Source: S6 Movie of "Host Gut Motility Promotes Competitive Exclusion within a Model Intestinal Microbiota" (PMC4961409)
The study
The authors use light sheet fluorescence microscopy of living, initially germ-free larval zebrafish to follow a defined community of two gut bacteria, Aeromonas and Vibrio, and ask what bacterial and host factors shape their populations.

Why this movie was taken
It is a time-series of one larva given Aeromonas (dTomato, magenta) at 4 days post-fertilization and Vibrio (sfGFP, cyan) in the water 24 h later. The larva is anaesthetised, unfed and held in agar. Each frame is a maximum intensity projection, assembled from four adjoining sub-regions, so seams are visible. About 80% of the intestine is shown, anterior to the left; the yellow line roughly marks the lumenal boundary, and the two bacterial channels are overlaid only inside it. Contrast is enhanced. Some midgut signal in the Vibrio channel is autofluorescence. Images were taken every 20 min; printed times are hours after Vibrio was added (6 h to 17 h in this file). Scale bar 200 µm.

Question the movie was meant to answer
How do the abundance and location of each bacterial species along the gut change over time, if at all, when both are present?

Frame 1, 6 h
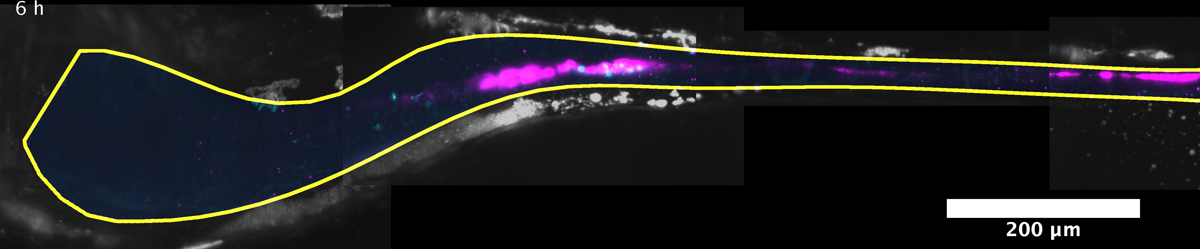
The larval zebrafish gut is an epithelial tube, widening anteriorly into a bulb and narrowing into the midgut. Smooth muscle coordinated by enteric neurons churns its contents and pushes them toward the vent, so a resident bacterium must grow, or hold its place by swimming, clumping or lodging in mucus, faster than it is expelled. This larva began germ-free and is unfed, leaving mainly host secretions and bacterial products as nutrients. Aeromonas has had a day's head start, and the experiment asks whether its established population keeps its numbers and position once Vibrio enters.

At 6 h, Aeromonas still dominates. Its dTomato signal is concentrated in dense, lobed, cord-like clusters along the lumen's midline just behind the bulb, with thinner strands further back and another dense stretch at the posterior end of the view. The midline position suggests cohesive masses suspended in the lumen, probably compacted by mucus and gut mixing, though a projection cannot exclude wall contact. Only a few single cells lie outside them.

Vibrio is apparently only starting to colonise: sparse sfGFP spots lie at the bulb's exit and beside or over the Aeromonas clusters, though some midgut spots could be host autofluorescence. The bulb is nearly empty of both species, leaving space open to the newcomer.

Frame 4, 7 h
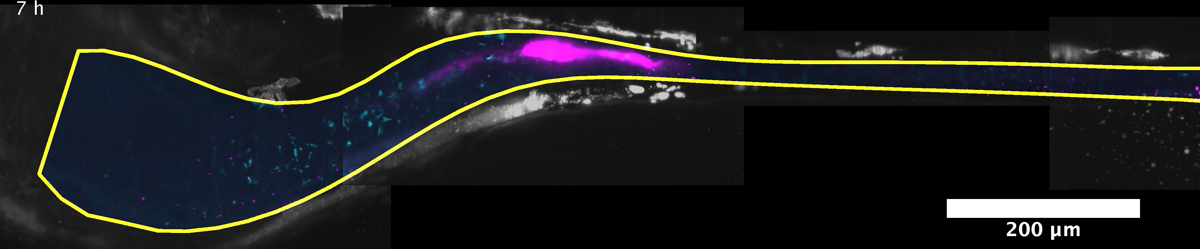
The gut is repacking and partly clearing Aeromonas while Vibrio begins to occupy the bulb. Behind the bulb, the lobed Aeromonas cord draws into two compact masses, which then join into one dense body with a posterior tail. Merging this quickly points to mixing of cohesive, probably mucus-bound cells more than to growth.

Further back, the midgut strands and posterior Aeromonas stretch persist for about 40 min, then almost vanish within one 20-min interval. A peristaltic push toward the vent is the likeliest cause, since death would rarely clear whole aggregates so abruptly, but the vent is out of view and some material may have moved forward. Clumping therefore keeps Aeromonas together but exposes it to loss in bulk.

Vibrio rises from a few spots to dozens of separate cells, now mostly in the rear bulb and its exit. Continued entry from the water probably adds to division, and swimming, known in this Vibrio, could help it remain there.

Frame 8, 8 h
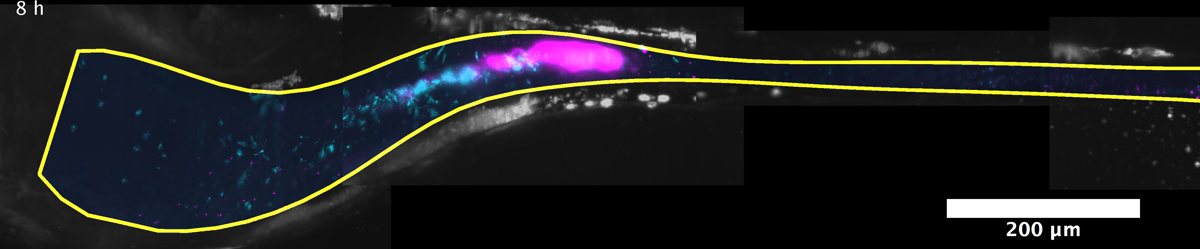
The gut is shuttling Aeromonas back and forth rather than simply expelling it, while Vibrio gathers at its anterior edge. The Aeromonas body pinches into two lobes joined by a thin neck, moves toward the bulb over three intervals as the lobes fuse, then slides partly back toward the midgut and elongates. This reversal suggests alternating forward and backward gut mixing, with retrograde contractions known in the larval zebrafish foregut. Saturated dTomato hides any modest growth. The midgut stays nearly empty of Aeromonas, which favours the earlier loss having been real expulsion.

Vibrio cells first scatter through the bulb; then, within one 20-min interval, a dense streak appears at the bulb's exit along the loose Aeromonas strand. By 8 h it reaches and overlaps the front of the main mass. That is too fast for division alone, so swimming cells, or a newly swallowed batch, were probably collected by flow and shared mucus. The projection shows overlap, not contact, and Aeromonas shows no clear loss from the encounter yet.

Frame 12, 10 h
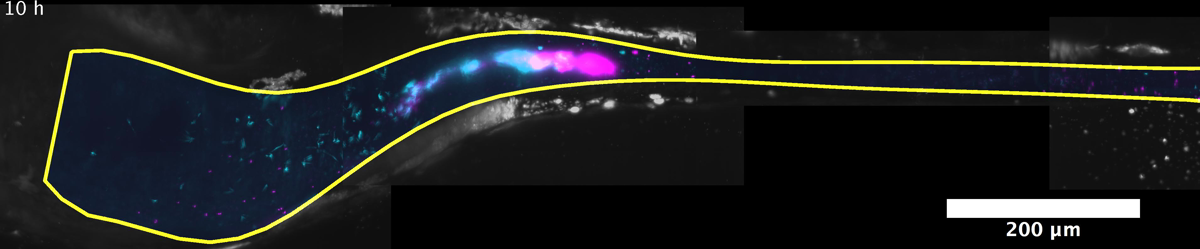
The main Aeromonas mass abruptly shrinks in view, either because the gut has expelled part of it or because it has been packed and overlain, while Vibrio keeps its place at the mass's anterior end. The mass first shifts toward the bulb and thickens, then slides back and elongates, continuing the back-and-forth mixing. Within the next 20-min interval its projected area falls by about half, leaving a short chain of lobes that persists at 10 h. A contraction tearing off cohesive material could do this, but no fragment is seen in the midgut, and saturated dTomato and the projection hide how much is compacted or stacked along the line of sight. Expulsion is therefore unproven. Direct killing by Vibrio should be more gradual and concentrated where the species overlap.

Vibrio's dense cord travels with the mass and now overlaps its front lobes, so some Vibrio are probably bound in the same mucus. Others stay dispersed in the bulb, changing positions between frames, and swimming probably spares them from bulk removal.

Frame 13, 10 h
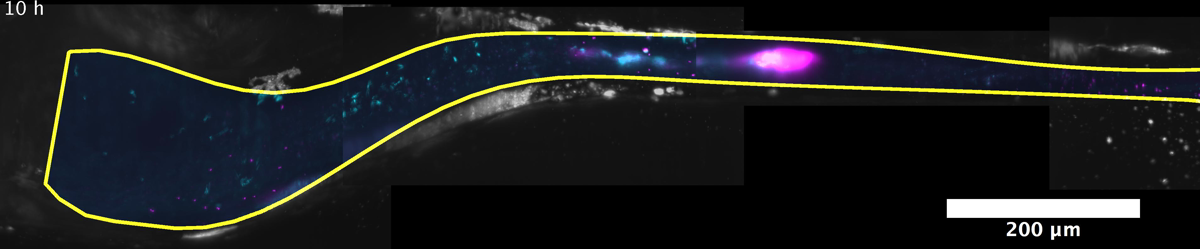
The gut has displaced the bound bacteria of both species into the midgut. Within one 20-min interval, the Aeromonas chain moves a little over 200 µm posteriorly and gathers into a single compact oval. Gut contractions in larvae of this age come about twice a minute (PMC11708011), so one frame cannot tell a net push from a large back-and-forth swing caught far toward the vent. The traced midgut lumen is about twice as wide around the oval, perhaps because the wall relaxes to receive the bolus, although the outline is only approximate.

Vibrio's dense cord is carried along too, supporting the idea that its aggregated cells were held in shared mucus. Only a smaller, dimmer streak now trails the Aeromonas, separated from it by a faint strand, so the material was probably stretched and partly torn apart. The missing Vibrio may have dispersed, been expelled or been packed into the Aeromonas mass, whose pale, anterior-leaning centre suggests some overlap.

Separate Vibrio cells remain in the bulb and its exit, consistent with swimmers escaping bulk transport. Aeromonas has mainly been displaced here; further loss is unproven, because the mass is still in view and its saturated signal hides packing density.

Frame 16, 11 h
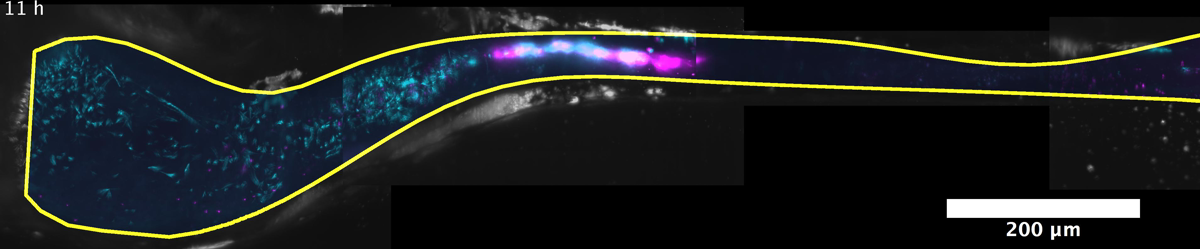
Vibrio is expanding rapidly as a free population, while the gut draws the displaced Aeromonas partly back and restretches it. In about an hour, resolvable Vibrio cells in the bulb and its exit rise roughly fivefold, to several hundred, densest toward the bulb's front. Growth at the rate measured for gut Vibrio, about 0.8 per hour (PMC7112236), would only about double them, so swallowed cells or cells moving in from nearby probably contribute. Long, curved sfGFP streaks suggest cells swimming during the scan, though filamentous cells are possible.

Within 20 min, a long mixed cord of both species reappears behind the bulb, so the earlier displacement was partly reversible, and the missing Vibrio had probably been compacted or hidden. Aeromonas smears out, then gathers into a posterior oval joined to the cord by a thin bridge. At that point it covers nearly the area it had at about 9 h, so much of the later shrinkage was probably packing rather than loss. By 11 h the oval is no longer seen in the midgut. It may have been expelled or drawn back into the cord; the cord ends close to the seam between two separately scanned sub-regions, so this frame cannot decide. Vibrio-rich stretches alternate with Aeromonas lobes in the remaining cord, consistent with shared mucus.

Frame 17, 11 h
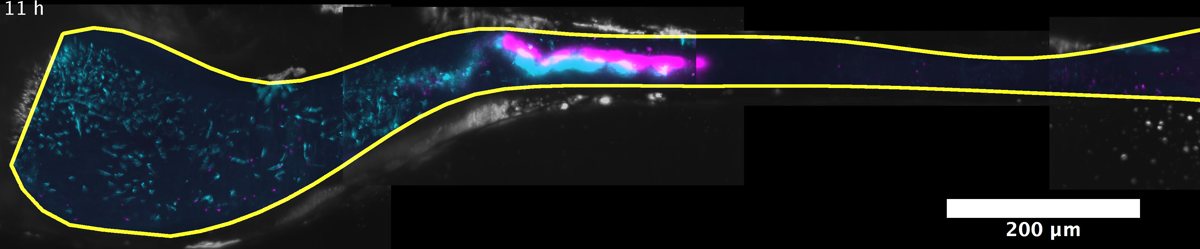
The mixed cord stays in place behind the bulb, and the apparent sorting of its two species into lanes is most simply movement of the gut between the two colour scans. Its posterior tip has barely moved, but Aeromonas now forms a continuous band along one side of the lumen and Vibrio a dense band along the other, with a thin strip of overlap. The two bands have the same bends and a nearly constant offset of about 9 µm; sliding one across by that amount restores the overlap seen at the previous time point. Twenty minutes is also too short for growth or competition to sort cells this way. A cord rolled so that layers stacked along the line of sight now lie side by side remains possible, but segregation is not shown.

Aeromonas covers about a third more area than 20 min before, so some of it was probably drawn back or hidden then.

Free Vibrio remain abundant and spread more evenly through the bulb, thinning somewhat at its exit, consistent with swimming cells redistributing or some joining the cord.

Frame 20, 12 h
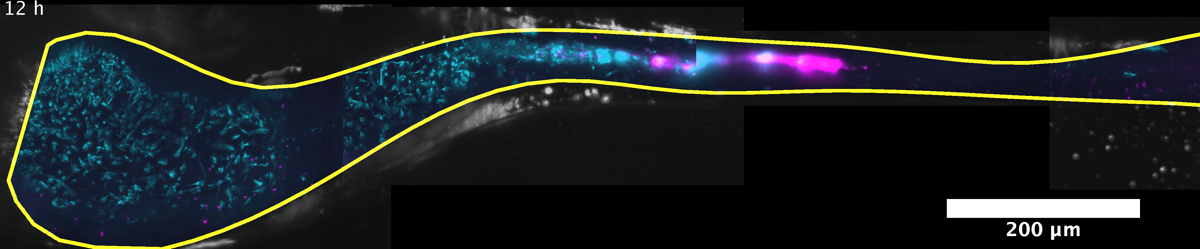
The gut is drawing the mixed cord back into the midgut, while free Vibrio keeps filling the space ahead of it. Within 20 min the two lanes are gone, leaving a kinked cord with extensive overlap, as expected if they came mainly from movement between the colour scans. The cord's tip then advances about 30 µm, and nearly 120 µm in the last interval. Dozens of contractions probably fit into each interval, so these steps sample the sum of many back-and-forth movements rather than single pushes. Stretching leaves Aeromonas as one posterior mass plus smaller lobes, covering less area than before. Some may be lost, but compaction or overlap could hide it.

Vibrio first condenses into a trailing cord at the bulb's exit, which by 12 h has loosened into clumps and single cells. This suggests reversible gathering by flow and mucus. Free cells become markedly denser in the bulb and its exit, probably through division, with swimming retaining them. The sparse rear-bulb stretch borders a seam, so it may partly reflect movement between sub-region scans.

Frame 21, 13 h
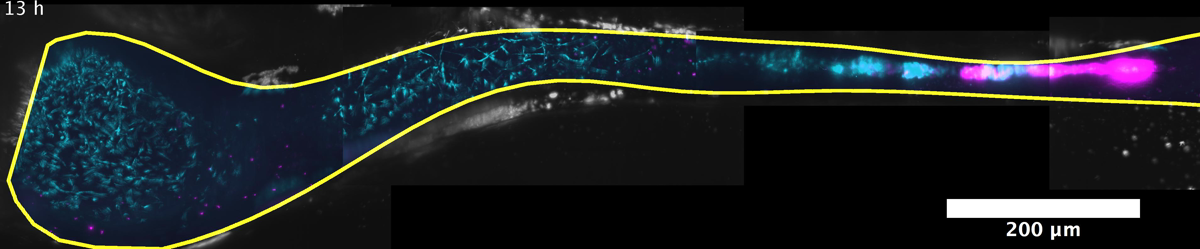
The gut has driven the whole mixed cord deep into the midgut, its longest displacement so far. In one 20-min step, both ends of the Aeromonas stretch travel about 320 µm toward the vent, nearing the posterior edge of the view, and the stretch keeps its length of about 200 µm. Such block movement suggests mucus-bound material carried by contractions, not growth or swimming, though many contractions may have contributed. The order is kept: Vibrio clumps, then a mixed stretch, then Aeromonas. The trailing Vibrio clumps lag somewhat, so it is the rear of the cord that lengthens. Aeromonas now covers more area than at 12 h, so the shrinkage noted then was probably mostly compaction or overlap, not loss.

Free Vibrio largely escape this transport. They remain dense in the anterior bulb, but thin in the rear bulb and its exit, where long curved streaks suggest swimming during the scan. Flow may have swept some away, though swimmers could simply have redistributed. The bulk of the visible Aeromonas is now exposed to expulsion, while Vibrio keeps an anterior reserve.

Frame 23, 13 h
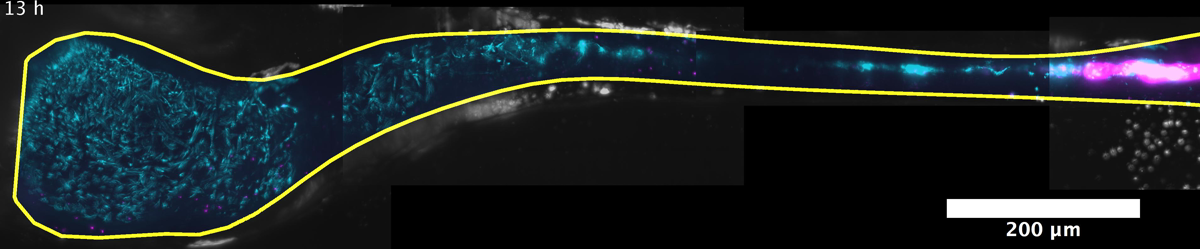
The gut leaves the mixed cord almost where it was after one 20-min interval, then moves the Aeromonas about another 100 µm toward the vent in the next. Its leading end now extends past the view, so its total can no longer be judged and expulsion is unproven.

Vibrio now overlaps much of the Aeromonas mass, where little was evident before. Division is too slow to explain this; the mixed stretch behind the mass was probably folded or compressed into it, or a rotation exposed hidden Vibrio. The trailing Vibrio clumps do not follow: the two nearest the cord hold position to within a few micrometres, and only the rearmost is lost. The cord has therefore come away from them, and they are probably held by the wall or lie in a stretch of gut that is moving its contents less.

Free Vibrio progressively refill the rear bulb and become denser overall. Such quick recovery favours swimmers spreading from the anterior reserve, with division probably adding cells. At the bulb's exit, some Vibrio gather into new clumps, a likely source of the next cord. The remaining gap borders a seam, so it may be exaggerated by movement between scans.

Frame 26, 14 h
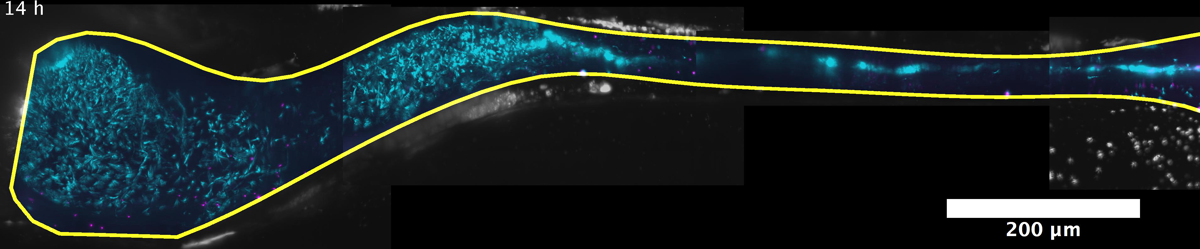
The gut has swept the last large visible Aeromonas mass out of the imaged region, leaving a gut dominated by Vibrio. The mass first creeps toward the vent, then disappears within one 20-min interval and has not returned by 14 h. Such abrupt bulk loss fits expulsion by posterior contractions better than killing by Vibrio, although the mass could still lie in the unseen hindgut. Most of the scattered dTomato spots were already at the same places hours earlier, so they are not debris of this mass but host autofluorescence or cells held at the wall.

A dense Vibrio streak remains where the mass had been. It was probably hidden within or behind the Aeromonas and peeled away, or slid back from beyond the view. The midgut Vibrio clumps still barely move, so this push was probably local, and the mixed cord no longer travels as one unit.

Free Vibrio thin at the bulb's exit, then refill it densely by 14 h, tapering into a bright new cord. Swimming, flow and division together probably renew this supply. Small spots along the posterior wall may be host autofluorescence.

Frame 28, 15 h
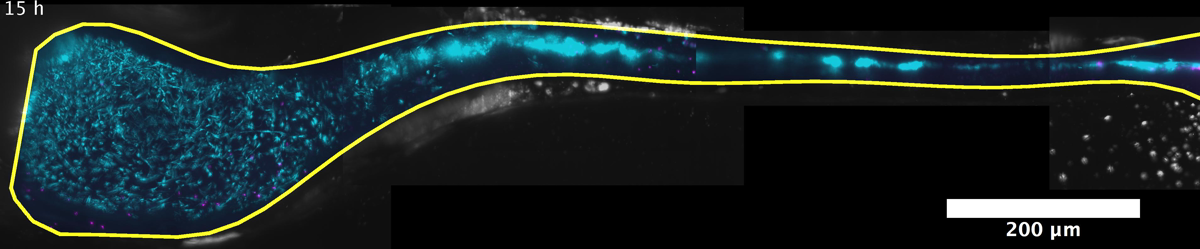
The gut is gathering free Vibrio at the bulb's exit into a new cord, while the bulb behind that supply stays densely populated. The dispersed cells first condense in the rear of the exit. Over the next 20 min the cord extends toward the bulb to roughly 200 µm, leaving few free cells around it. Loss of dispersed cells as the cord brightens favours collection by flow and mucus over growth alone, though some cells may have returned to the bulb. Vibrio can thus enter the bound state that exposed Aeromonas to expulsion, but keeps a free reserve that now fills the rear bulb, probably by swimming and division.

The midgut clumps hold position while becoming rounder and brighter, so no strong push reached them; compaction or local growth could explain this.

Aeromonas has not rebounded. A little signal remains at the posterior edge, while the bulb spots stay fixed, as expected of host autofluorescence or wall-held cells rather than a spreading population.

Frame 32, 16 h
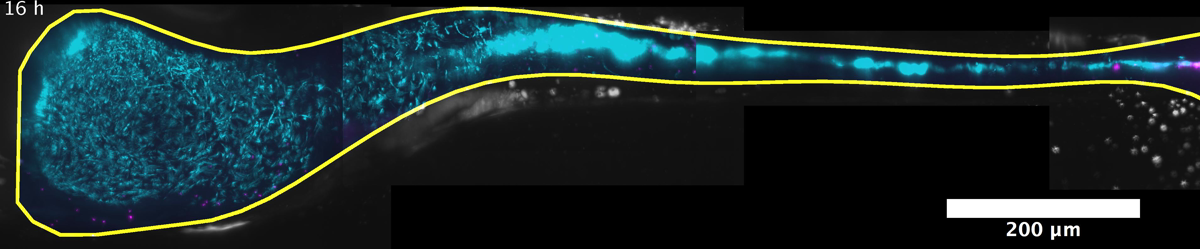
The gut is packing more free Vibrio into the cord behind the bulb, then starting to pull that cord into the midgut. The cord first becomes continuous, then within 20 min thickens sharply at its bulb-facing end as free cells just ahead of it thin out. This again favours collection by flow and mucus, with division probably adding cells; saturated sfGFP hides how many. In the last interval its tail advances about 80 µm as the front frays, consistent with a modest contraction stretching the cord.

The free supply recovers: the rear bulb empties, then refills, and by 16 h the bulb's exit is crowded again. Winding streaks near the cord's front fit swimming tracks recorded during the scan. Vibrio also brightens along the bulb's anterior wall, perhaps a local accumulation.

The midgut clumps barely move, so the push does not reach them. The posterior Vibrio streak thins, while small Aeromonas aggregates appear at the posterior edge, probably slipping back from beyond the view rather than regrowing.

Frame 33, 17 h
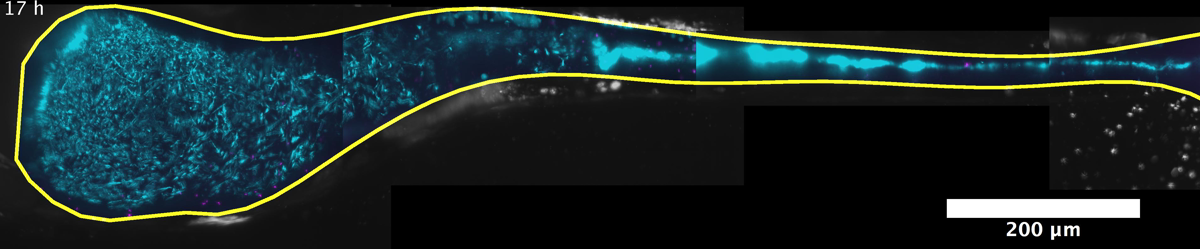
The gut has now driven the Vibrio cord into the midgut, so Vibrio's bound cells are moving down the same route that removed Aeromonas. The cord's bulb-facing end retreats by about 115 µm, leaving only scattered cells where it lay, and large clumps now nearly meet the older midgut clumps. Those hold position while the forward one lengthens, so the push probably faded there and packed new material against them. The cut-off shape at the seam may reflect motion between sub-region scans.

Free Vibrio thin at the bulb's exit, perhaps collected or swept along, but still fill the bulb and its anterior wall, so the reserve survives this push.

The Aeromonas aggregates at the posterior edge are gone, supporting slippage in and out of view rather than regrowth. Overall, the movie shows Aeromonas falling through abrupt bulk losses while Vibrio holds the bulb. That favours unequal resistance to gut transport, though Vibrio could still have promoted those losses indirectly.

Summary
The larval gut mixes its contents back and forth and carries them toward the vent, so bacterial persistence depends on growth, entry and resistance to transport. At 6 h, Aeromonas dominates as dense midline clusters behind the bulb and further back, probably held together by mucus, while Vibrio is sparse. Around 7 h the more posterior Aeromonas disappears within one 20-min interval. The remaining mass oscillates, and by 8 h Vibrio cells overlap its front. Between 9 and 13 h the Aeromonas area shrinks and recovers repeatedly, so most of these changes are probably packing and overlap rather than loss. From about 11 to 12 h, free Vibrio fill the bulb, probably through division plus continued entry, with swimming helping to retain them. The mixed cord is drawn into the midgut at 12 h and deeper by 13 h. By 14 h the last large Aeromonas mass has left the view, probably expelled, while the Vibrio clumps behind it stay put. Vibrio repeatedly gathers into cords behind the bulb from 8 h, most strongly after 14 h, and the last of these moves into the midgut by 17 h, yet a dense free population remains in the bulb.

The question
Aeromonas falls from dominant to nearly undetectable in the imaged region through two clear, abrupt losses, at about 7 h and 14 h, while its remaining mass shifts from behind the bulb toward the vent. Vibrio rises from sparse spots to a dense population filling the bulb, with aggregated cords and clumps extending through the midgut. The 6, 10, 12, 14 and 17 h frames show this reversal. The movie answers the descriptive question clearly for this larva, but only partly in numbers: signals saturate, projections hide depth, some Vibrio-channel signal is autofluorescence, and about 20% of the gut is unseen. Images 20 min apart also cannot resolve single contractions, which come about twice a minute in such larvae (PMC11708011). The movie does not show whether Vibrio causes the losses. In the study's companion movie of Aeromonas, with no Vibrio described, gut contractions swing a large cluster about and clear most of it from the imaged plane within two minutes, so transport alone can move such clumps.

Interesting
First, Vibrio seems to switch between free and cord-bound states, as the exit empties and a cord brightens. The free reserve could buffer it against expulsion. I am fairly confident of the gathering, less of the mechanism. In later work, non-motile and non-chemotactic Vibrio mutants became aggregated in the lumen and were abruptly expelled, and non-motile invaders no longer displaced Aeromonas (PMC7112236); labelling mucus and imaging faster would test whether wild-type cords form the same way.

Second, Vibrio forms a bright accumulation along the bulb's anterior wall, present at 14 h and stronger at 17 h. A companion movie of Vibrio shows dense gatherings in the anterior bulb building within minutes despite contractions, so Aeromonas is probably not needed for it. It could be attraction to host secretions, an entry site or attachment. Confidence in the accumulation is moderate, in its cause low; view optical sections with an epithelial marker and track single cells.

Third, Vibrio might promote the Aeromonas losses through the host. Zebrafish Vibrio can roughly double the strength of gut contractions through its type VI secretion system (PMC11708011), and the traced midgut lumen here widens about twofold at 10 h. Confidence is low: the outline is approximate, and its widening at the posterior edge at 11 h happens in one step and takes in tissue that did not move, so it may only be a redrawn line. Measure motility before and after Vibrio enters, and test Aeromonas persistence in larvae with impaired enteric neurons and with Vibrio lacking that secretion system.

